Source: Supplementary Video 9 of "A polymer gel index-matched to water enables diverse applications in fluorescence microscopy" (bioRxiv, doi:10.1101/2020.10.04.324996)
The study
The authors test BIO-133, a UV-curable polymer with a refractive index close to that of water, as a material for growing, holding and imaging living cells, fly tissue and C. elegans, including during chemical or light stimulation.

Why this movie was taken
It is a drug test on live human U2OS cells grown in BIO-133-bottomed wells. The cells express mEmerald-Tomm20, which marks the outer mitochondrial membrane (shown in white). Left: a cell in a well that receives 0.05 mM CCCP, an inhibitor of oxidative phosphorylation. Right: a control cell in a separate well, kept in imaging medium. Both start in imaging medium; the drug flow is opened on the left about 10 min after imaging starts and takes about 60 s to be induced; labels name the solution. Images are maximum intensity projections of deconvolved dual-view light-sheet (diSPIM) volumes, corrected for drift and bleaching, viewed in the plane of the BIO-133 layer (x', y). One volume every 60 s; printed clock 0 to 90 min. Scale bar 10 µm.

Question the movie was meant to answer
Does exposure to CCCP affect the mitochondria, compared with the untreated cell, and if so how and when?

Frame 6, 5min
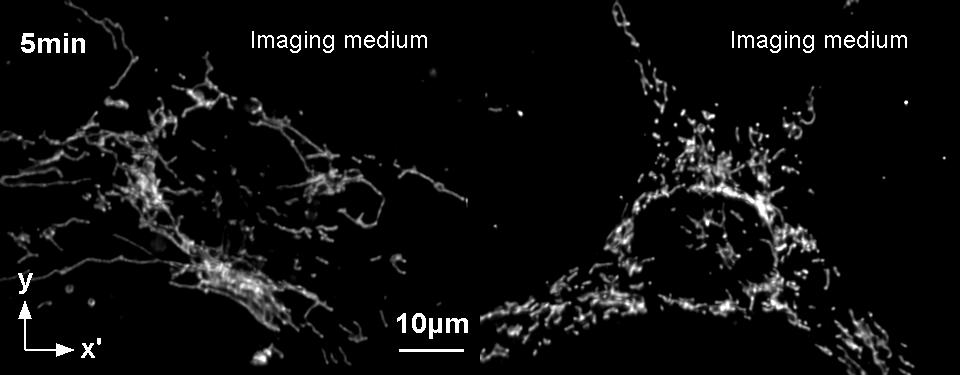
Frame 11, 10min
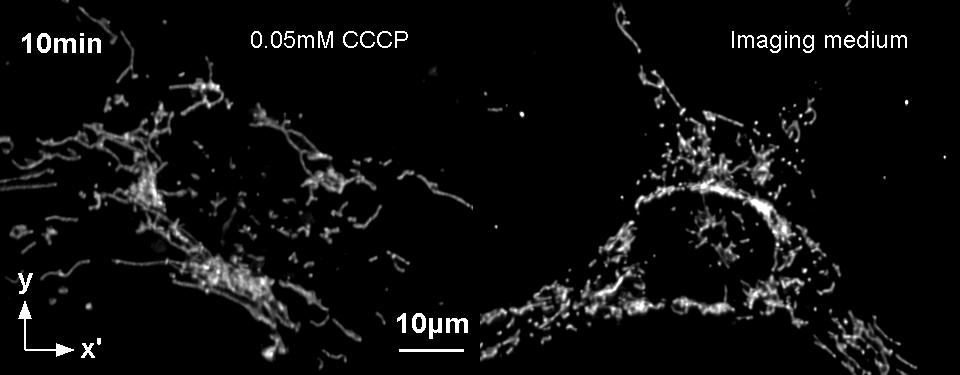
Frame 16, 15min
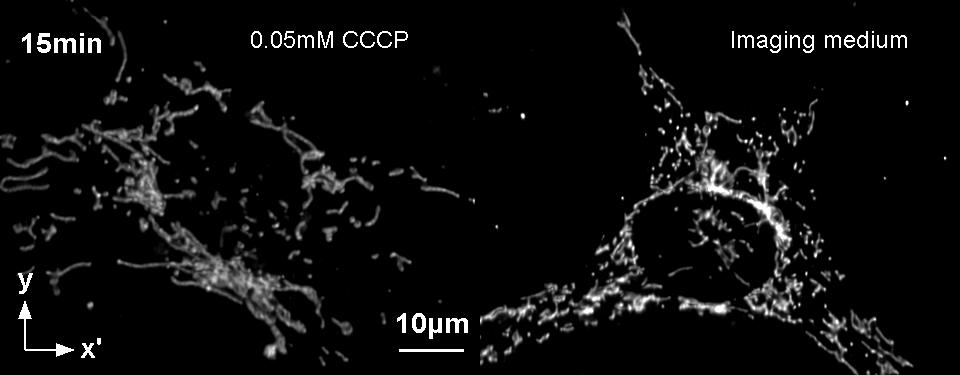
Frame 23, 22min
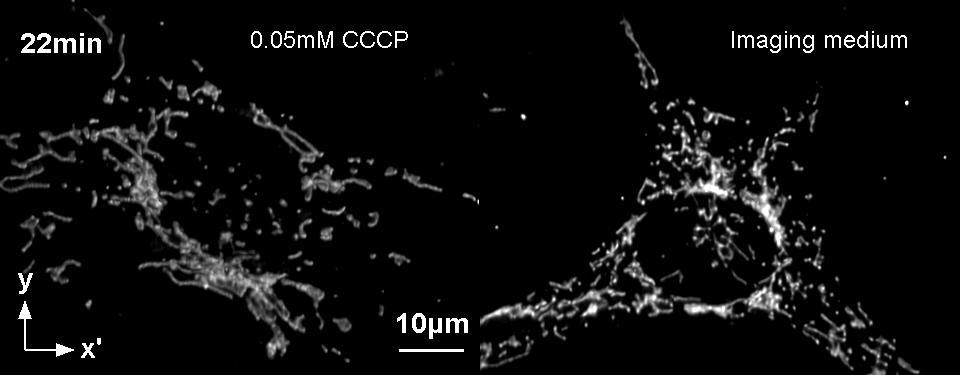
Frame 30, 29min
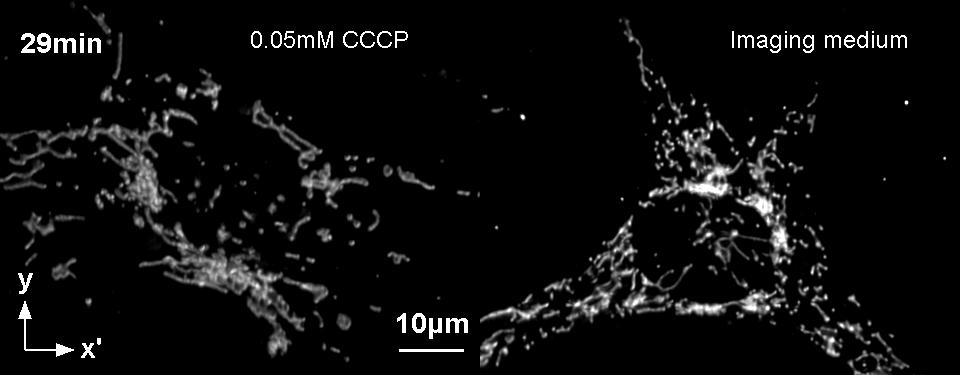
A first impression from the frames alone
Movement stalls within about a minute of expected drug arrival, well before most of the shape change. By the notes' measurements, isolated mitochondria drop from just under 0.3 to about 0.2 µm per minute from 11 min and to about 0.15 by 15 to 30 min. Rounding, hollowing and breakage continue for over an hour. Many cultured cell lines can make ATP by glycolysis, so if the medium contained glucose, ATP loss alone might not stop motors this fast. Guesses: ATP synthase running in reverse and consuming ATP, release of mitochondrial calcium acting through Miro, cytosolic acidification, or a stiffer cytoplasm that also suppresses passive jitter. The order suggests that transport and shape respond to different consequences of uncoupling.

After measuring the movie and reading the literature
Mitochondria slow as they swell after uncoupling
In the one CCCP-treated cell shown, mitochondria move clearly less within about two minutes of opening the drug line, and they shorten and thicken over the same minutes, so there is no sign that the slowdown comes well before the shape change.

What cannot be tested comes first. The movie shows one treated and one control cell, the control well had its tubing disconnected, and there is no readout of ATP, pH or calcium. Flow and drug are therefore confounded, and every mechanism is untested.

The slowdown itself is real in that one cell. Comparing 0-10 with 12-22 min, 153 of 174 blocks move less; the control gives 125 of 210, and a before-drug comparison in the treated cell gives 93 of 176. Median displacement is about 0.20 um per minute before the drug, 0.15 by frames 12-13, about 0.12 by 15-30 min and 0.09 late. Moves over 1 um in a minute fall from 5.4% to 1.8% of blocks. Blur does not produce this, and synthetic warps of known size are recovered. 'Stall' overstates an early loss of about 25-40%. The control also slows, but in its first five minutes, without drug.

The claimed order is not supported. By frames 13-15 the mitochondrial skeleton is shorter in 15 of 18 tiles and mitochondria are wider in 16 of 18, against 10 and 11 of 17 in the control. Single change points put length and aspect at frame 11 and width and motion at frame 12. Resampling the cell spatially leaves the order open: length precedes motion in 54% of resamples and ties in 42%, while width follows motion in 48%. About half the final change in length, aspect and tubule width is done by then. Against this reading, area-based width is only 35% done and a high threshold shows no early step. Rounding does go on for an hour, but it does not wait for the slowdown.

The paper's Fig. 4c already shows a swollen bulb at 11 min. Its text reports fragmentation within minutes and nothing on movement; Supplementary Fig. 11 shows only the device. The nearest paper opened, PMC5762872, reports shape change starting tens of seconds after CCCP in MEF and HeLa cells, which fits. What remains new is a measured slowdown in one U2OS cell.

The likely reading is an ordinary uncoupling effect on transport and shape together, perhaps through ATP loss (inference). The imaging solution has no stated glucose; I recall it as glucose-free but did not verify this. Second-scale imaging with vehicle flow would be needed to order the two.

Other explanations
1. Flow, pressure or medium exchange rather than CCCP (about 0.18). For: control tubing was left disconnected, so flow and drug are fully confounded. Against: lasting shortening and rounding match the published CCCP phenotype (PMC5762872); no large global shift at frames 11-13.

2. Registration, blur or focus artefact (about 0.04). Against: added blur leaves pre-drug displacement at 0.274-0.287 um against 0.177 after drug; synthetic warps of 0.15 and 0.31 um return 0.16 and 0.31; measured tubule brightness does not fall. Blur does raise block correlation (0.886 to 0.960), so correlation is not used.

3. Slowdown mainly a by-product of rounder, wider objects (about 0.1). Against: size-matched objects slow too. Not separable from swelling.

4. Spontaneous or light-induced decline (about 0.06). For: long tubules break at frames 7-8, before the valve opens; the control slows in its first 5 min. Against: the treated cell's pre-drug null is flat (93 of 176) and the control has no step at 11 min.

5. Calcium/Miro, acidification, stiffer cytoplasm, reverse ATP synthase: mechanisms under the best explanation, all untested with one outer-membrane marker.

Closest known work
NEAREST, opened: PMC5762872 (Miyazono et al. 2018). Same: CCCP, live mammalian cells; potential falls within seconds, shape change starts in tens of seconds and completes in minutes, long mitochondria shortening gradually. Differs: 10 uM CCCP, MEF/HeLa, matrix labels; the passages read do not measure motility. What is left as new: only a measured drop in displacement in one U2OS cell, on the same minutes as the shape change.

PMC5833434 (opened, passages): CCCP depolarises and is cited as causing fission; calcium release in isolated mitochondria depended on the permeability transition. No motility result in those passages.

PMC10000496 (opened, passages): ATP sensor paper; only a TMRM check with FCCP was returned.

PMC7514293 (not opened; abstract snippet): ATP-depleted Jurkat cells have lower diffusion parameters. Same direction, not CCCP-specific.

From memory, a lead only: neuron papers in which FCCP or ATP loss reduces mitochondrial movement. Searches did not retrieve one.

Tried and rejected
- Raw frame difference and block correlation as slowdown measures: both respond to blur.
- First registration script failed on a library argument; redone by direct cross-correlation.
- 'Shape leads motion by one frame' from single change points: withdrawn as a claim, because spatial bootstrap does not resolve the order.
- Pre-drug swelling from frame 9: per-tubule intervals overlap, so not claimed.
- Threshold 70 hides the early shape step.
- Displacements at 4-8 min lag were not read as exponents, since the search window saturates.
- Videos 1 and 3 differ in sampling and scale; rough baselines only.
- Over the nucleus (about 19 blocks) the slowdown is weak and irregular.

